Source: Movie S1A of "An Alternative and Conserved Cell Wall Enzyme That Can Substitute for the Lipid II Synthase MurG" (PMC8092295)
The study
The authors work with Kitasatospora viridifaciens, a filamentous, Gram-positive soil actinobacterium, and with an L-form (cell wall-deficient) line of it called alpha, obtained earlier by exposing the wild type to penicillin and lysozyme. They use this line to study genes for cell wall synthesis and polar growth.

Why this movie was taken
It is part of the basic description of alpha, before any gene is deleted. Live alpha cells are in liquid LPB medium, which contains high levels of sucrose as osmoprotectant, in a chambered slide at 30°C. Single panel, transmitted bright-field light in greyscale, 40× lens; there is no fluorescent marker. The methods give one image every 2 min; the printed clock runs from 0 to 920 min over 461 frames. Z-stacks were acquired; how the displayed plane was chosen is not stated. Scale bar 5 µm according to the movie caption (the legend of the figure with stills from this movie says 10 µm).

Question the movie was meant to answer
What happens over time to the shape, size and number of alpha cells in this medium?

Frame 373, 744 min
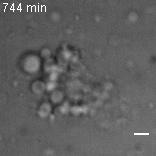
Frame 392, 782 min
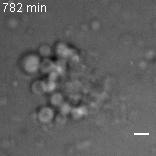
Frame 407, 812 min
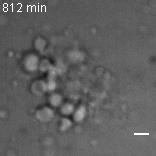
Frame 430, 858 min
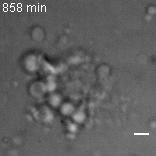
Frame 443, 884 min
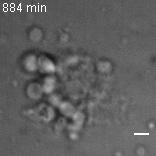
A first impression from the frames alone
A sphere that enlarges, deforms and nearly sheds a bead emerges from apparent lysis debris. Seen: by 744-762 min the strand left by the lysed largest cell is only faint grains. Near its upper end a faint small ring is visible by about 812 min. It widens from about 2.5 to 3.5 µm, gains contrast, deforms at 882-884 min and has a separate-looking bead at 906-920 min. Inference: a sub-resolution sealed fragment may have survived and recovered hours after rupture, so rupture could itself act as a propagation route. The ring could also be a drifting cell that settled or rose into focus, and its link to the strand was not tracked frame by frame.

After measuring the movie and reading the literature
A sphere appears late beside burst-cell debris
In one movie, a single small body at the rim of burst wall-less bacteria became a visible sphere, widened and formed a bead on its side, but nothing shows whether it came from a burst cell, a neighbour or the liquid.

What cannot be tested comes first: there is one such sphere in one movie, unmarked and in one plane, and the companion movie has no comparable burst. Its origin is inference.

Late in this movie, after the first mother cell has burst (578-580 min) and the largest neighbour has collapsed to a strand (702-704 min), a sphere appears at the right rim of the cluster. I followed it at every frame.

The sphere is real. Its site is as flat as background until about f388. A stationary dark crescent develops at f389-391 (776-780 min), earlier than the reported 812 min, reaching 8 SD and then 11-18 SD below baseline. The same test finds none in the empty field (0 of 37,524 overlapping patch-frames), though it also fires beside other cells, so it marks a body but not its source. A compact bead brightens there over f398-400 and slides right to the strand's halo, leaving a ring. The ring's rim-to-rim width goes from 3.0 to 4.67 µm in 24 min, mostly by its right edge, then more slowly to about 6 µm; contrast rises about fourfold. It deforms around 880-888 min, and from f453 a side bead is separated by a background-level valley, without leaving.

Emergence from the strand is not supported: the ring begins about 5 µm from the strand tip with flat background between. Simple settling fits poorly: 0 of 95 free particles stayed put for three frames, and the one settling cell I followed arrived at full size. But a small speck did stay stuck nearby, so landing remains possible (22%). Field drift is excluded and global focus change unlikely; local movement in z is not. The early widening is too fast for biomass growth, which counts against regrowth in general, including my own reading, unless swelling, focus or inflow contributes. An adjacent body collapses in the same minutes, so filling through an unseen tether is possible (18%).

My best reading is an ordinary progeny body or released vesicle on the debris (48%); regrowth of a resealed fragment is about 8%.

The paper describes progeny release and first lysis only; its 920-min panel shows the sphere unlabelled, and Fig S1 shows internal vesicles in one cell. In Listeria L-forms, released vesicles survive collapse, and contents without visible vesicles gave colonies in 5% of 20 transfers against 27% of 15 for vesicles. The raw z-stacks, with membrane and DNA labels in repeats, would decide it.

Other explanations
R1. Drifting small cell or particle landed on the debris, or joined a resident body: about 22%. For: landing is real here; the left cell appears abruptly at f41 at full size, moves several px per frame and settles by about f48; a small speck stayed near (98,58) for about 100 frames (medians f292-391), so small things stick close by; the f400 bead brightens abruptly. Against: the crescent was stationary from f391 and the ring started small, unlike the landing control (n = 1).
R2. Tethered lobe filled from the upper neighbour: about 18%. For: from f390 that body extends toward the site and it collapses at f406-409 (810-816 min) while the ring expands; faint grains lie between. Against: no continuous tube resolved; the crescent precedes the collapse.
R3. Sealed fragment of a lysed cell recovered and regrew: about 8%. For: the site lies beside debris, more than 70 min after the f352-353 rupture. Against: not continuous with the strand (0 linked frames found before f398); expansion too fast for growth; the only nearby literature test gave 5% of 20 transfers, ascribed to unseen vesicles.
R4. Focus or display artefact only: about 4%. For: contrast and apparent width depend on focus. Against: the dust is steady at f380-461 and the left cell at f396-414 (its fit was unstable at f390-394); expansion is one-sided; the body gains a bead.

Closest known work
Nearest: PMC5123018 (Listeria L-forms 2016; passages read). Internal vesicles freed by mechanical rupture formed colonies in 27% of 15 transfers, contents of ruptured cells without visible secondary vesicles in 5% of 20, intact cells in 38% of 29; in liquid, external vesicles stay linked by strands (pearling). It nearly tests the proposed idea. What is left as new: one unmarked K. viridifaciens sphere that became visible more than an hour after neighbours burst; no new mechanism.
PMC3368840 (Listeria L-forms 2012; passages read): most internal vesicles stay intact on collapse, freshly released ones often have low phase contrast, metabolic signals appear after about a minute. Differs: vesicles are seen at once, with markers.
PMC10963365 (Gram-positive protocells 2024; passages read): lysis releases daughter cells and hollow vesicles among membrane debris; some lysis yields none.
PMC6279842 (K. viridifaciens S-cells and L-forms 2018; passages read): inner vesicles, tubular protrusions, progeny after deformation; no post-lysis regrowth in the passages read.
PMC9500057 (strain alpha 2022; passages read): internal vesicles hold outside medium and no DNA.
PMC4834629 (P. aeruginosa 2016; passages read): membrane fragments reseal into vesicles, not growing cells.

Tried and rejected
Template matching backward: 0.32-0.48 at f360-391, 0.64 at f392, so the trace ends at about f391. Kymographs strand-to-ring and upper-body-to-ring: no continuous link in either. Phase correlation for drift at f360-406: 0.3 px or less, shared by the left cell. Settling-event detector: 36 hits, too mixed to give a landing rate. Sustained-darkening control: 0 hits in the empty field, but about two dozen other patches, so the crescent is real but not diagnostic. Ring fits at f402-403 were unstable while two lobes overlapped; width is taken from f404. Left-cell fit fails where it locks at 9.33 µm (most early windows and f362-391); those are ignored. Blob persistence covers bright free particles only; faint slow or already stuck ones escape it.

